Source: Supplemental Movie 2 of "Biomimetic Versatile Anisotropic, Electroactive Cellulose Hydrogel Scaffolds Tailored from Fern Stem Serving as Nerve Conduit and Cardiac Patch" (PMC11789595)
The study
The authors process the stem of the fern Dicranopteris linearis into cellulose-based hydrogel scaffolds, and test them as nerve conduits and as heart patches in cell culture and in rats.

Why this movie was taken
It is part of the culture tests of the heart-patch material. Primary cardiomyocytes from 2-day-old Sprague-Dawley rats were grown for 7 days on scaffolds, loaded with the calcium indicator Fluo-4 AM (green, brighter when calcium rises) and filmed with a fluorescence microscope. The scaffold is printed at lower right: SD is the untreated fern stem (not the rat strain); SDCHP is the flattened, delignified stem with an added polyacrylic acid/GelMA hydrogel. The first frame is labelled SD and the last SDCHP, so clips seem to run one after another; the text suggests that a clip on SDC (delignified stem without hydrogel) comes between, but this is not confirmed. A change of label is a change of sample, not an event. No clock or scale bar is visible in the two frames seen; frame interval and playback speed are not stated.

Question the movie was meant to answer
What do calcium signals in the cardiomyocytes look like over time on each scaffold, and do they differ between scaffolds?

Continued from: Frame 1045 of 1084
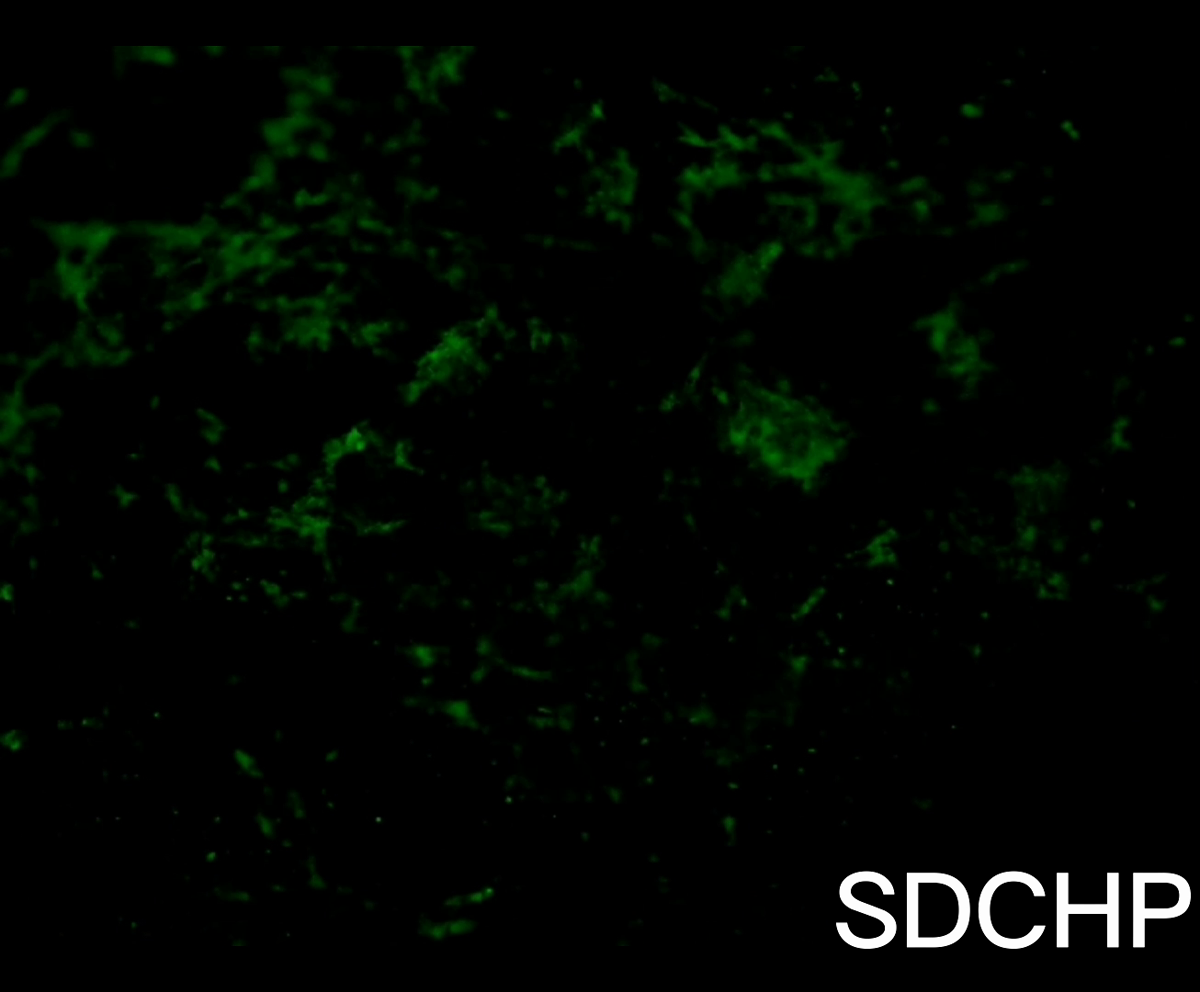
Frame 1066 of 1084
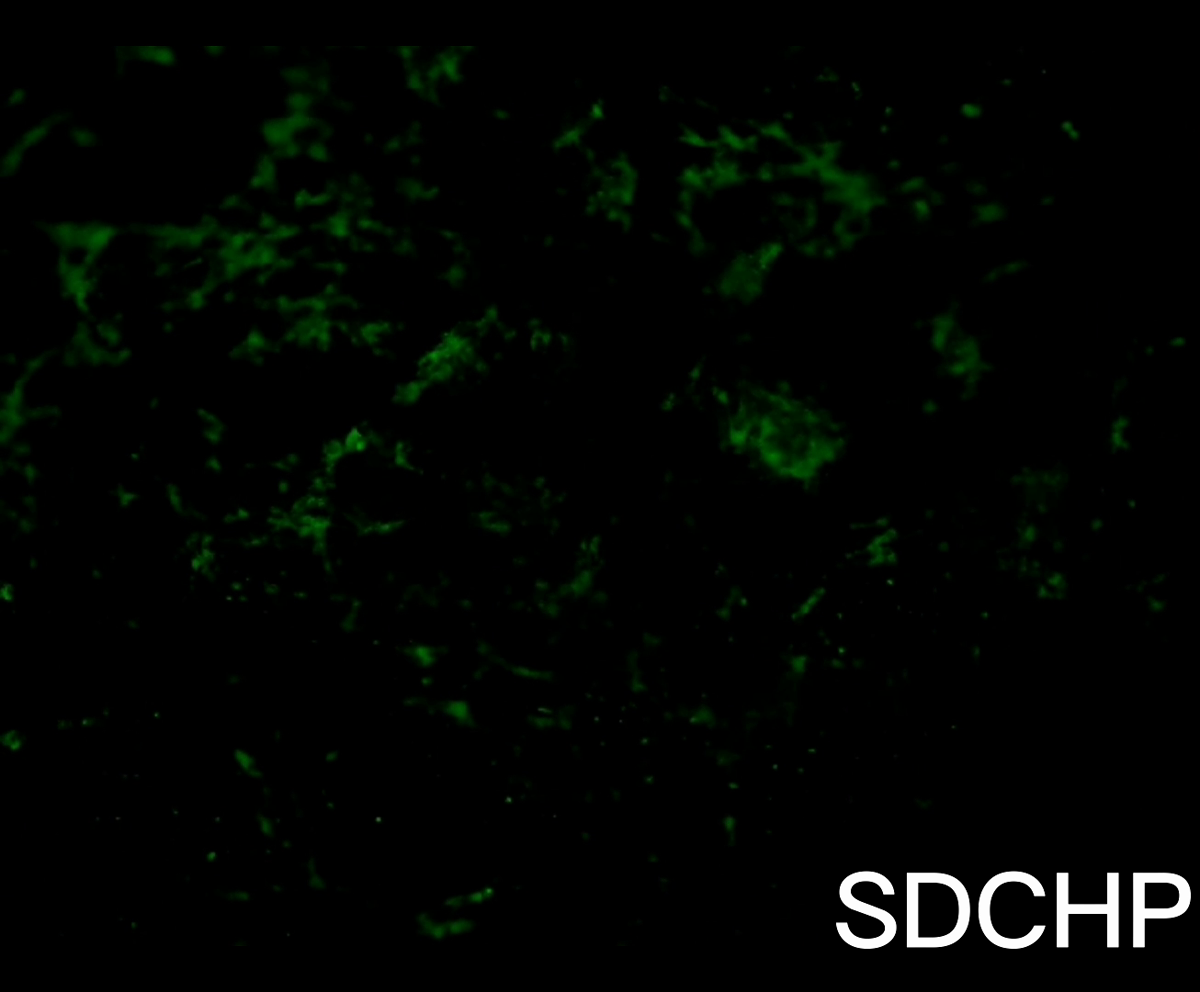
The SDCHP network clears the last calcium from its latest beat and then rests. A faint Fluo-4 excess in the thin connecting cells of the upper network, and in the cells below the large aggregate, fades mostly by about 1052. The network's signal then drifts slowly down to 1066. The tail probably reflects SERCA and sodium-calcium exchange working more slowly as cytosolic calcium nears its resting level, with slow release of calcium from the dye and other buffers perhaps adding to it. Bleaching or dye loss probably explains the longer drift: since the clip began, resting brightness has fallen by about 40 per cent in the large aggregate and 60 per cent in the upper network.

Scattered single cells still brighten and dim alone between beats, some at places that flashed in earlier rests. The rest of the network stays quiet as a whole, as expected if most of its cells follow a shared pacemaker while a minority does not. By 1066 about 40 frames have passed since the last rise, so the next beat is due but not yet late. The aggregates keep their shape, and no contraction is clear.

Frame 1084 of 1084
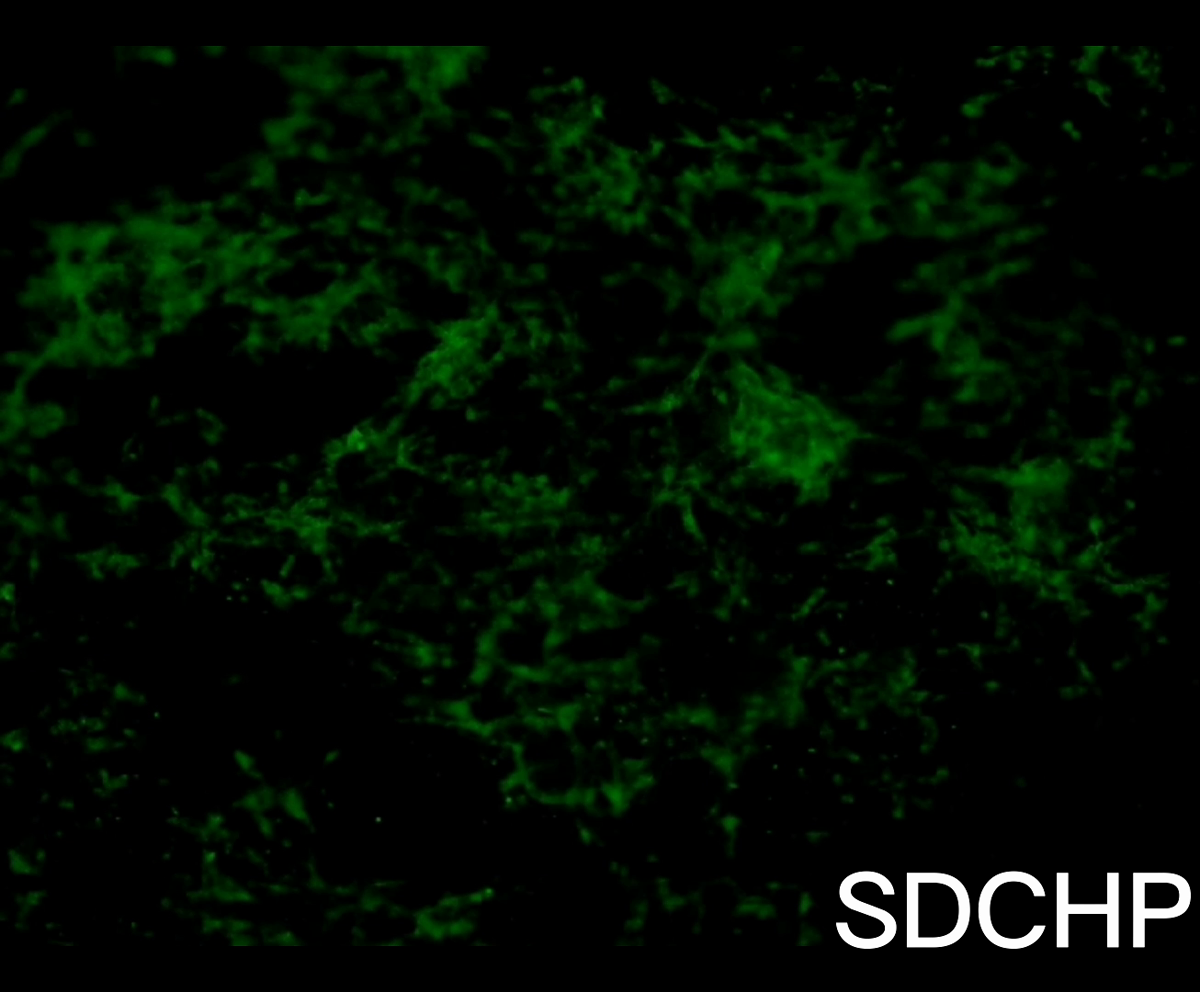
The SDCHP network fires once more, and this beat again shows a lag across the culture. By 1069 Fluo-4 is high in the large aggregate, the strands and cells below it, and the mesh of previously dark cells on its other side, while the blurred upper network farthest from it is only partly lit. By 1081 that network has filled in, as the large aggregate and the mesh beside it are already clearing.

Opposite changes at the same moment cannot come from the lamp. They fit an action potential conducted through gap junctions and reaching the upper network last, as in the first four beats, and support my reading of its prominence at 987 as late activation. Images that look held from 1069 to 1079 prevent any speed estimate, and this beat's origin is unseen, although the flank led the first, second and fourth.

The rise comes about 40 frames after the last, so the rhythm persists. The movie ends with calcium only partly cleared and no clear contraction. Across these clips, activity goes from separate cells and small groups on SD, through clump-wise firing on SDC, to a shared, nearly culture-wide beat on SDCHP, though one field each cannot exclude seeding differences.

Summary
In neonatal cardiomyocytes, as known from other work, an action potential opens L-type channels and releases sarcoplasmic reticulum calcium; SERCA and sodium-calcium exchange then clear it, and gap junctions pass excitation on. Fluo-4 reports the calcium; the coupling and clearance machinery here is inferred.

On SD, most of the separated, mostly aligned cells stayed steady, but roughly a fifth to a third fired locally and out of step. One elongated cell fired about nine times (213 to 453) without its neighbours. Some 20 blurred cells rose together near 240, and 30 to 40 cells at one end of the upper band near 305, 363 and 449.

On SDC (by 508 to 781), clumps fired locally. An island rose near 507, 627 and 735; the central aggregate followed twice, then failed to follow. The upper aggregate rose once, near 535, and never fully returned to its starting level. The lowest clump had no shared transient, only single cells flickering.

On SDCHP (by 790), a branching network produced seven wide transients, beginning or first seen near 805, 847, 901, 941, 987, 1027 and 1069, about 40 to 50 frames apart. The fourth and fifth were shown without their peaks. Cells flanking the large aggregate led when the start was visible, and the upper network lagged. Scattered single cells also fired between beats, and resting brightness fell by about half. No clear contraction was seen on any scaffold.

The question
The movie answers this partly. The calcium patterns differ clearly between these three fields: independent, repeated local events on SD (213 to 303, 305 to 402, 447 to 471); repeated but incompletely coordinated clump transients on SDC (507 to 535, 627 to 631, 735 to 781); and repeated, widely shared transients on SDCHP (805 to 823, 847 to 863, 898 to 907, 941 to 957, 987 to 1005, 1027 to 1045, 1069 to 1084). The main difference is how many cells share each event, not whether cells are active at all.

It does not show that the scaffold causes the difference. There is one field per scaffold, and cell number, seeding, dye loading and exposure may differ. Without a time scale, and with images held for about 4 to 12 frames and some apparently skipped, absolute beat rates, conduction speeds and transient durations cannot be compared.

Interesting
First, on SDCHP the flank of the large aggregate rose first at 805, 847 and 941, and the upper network last at 815, 855, 945 and 1081. This probably reflects conduction from a source on or beyond that flank; I am fairly confident. Fast voltage mapping, pacing from each side and a gap-junction blocker would separate conduction from a second pacemaker.

Second, the SDC island led the central aggregate twice, then fired alone (735 to 781). A small source may sometimes fail to excite a large, weakly coupled mass, but independent pacemakers fit too; confidence is low. Longer recordings, cutting between the clumps and connexin-43 staining would test this.

Third, many SDCHP cells were nearly dark at rest yet lit up with each beat (797 against 811), while most SD cells were visible but steady. The responders may be cardiomyocytes with low resting calcium, and steady cells may be fibroblasts or unhealthy muscle cells. The contrast is clear, its cause uncertain. Troponin and vimentin staining, with ratiometric calcium imaging and field stimulation, would tell.

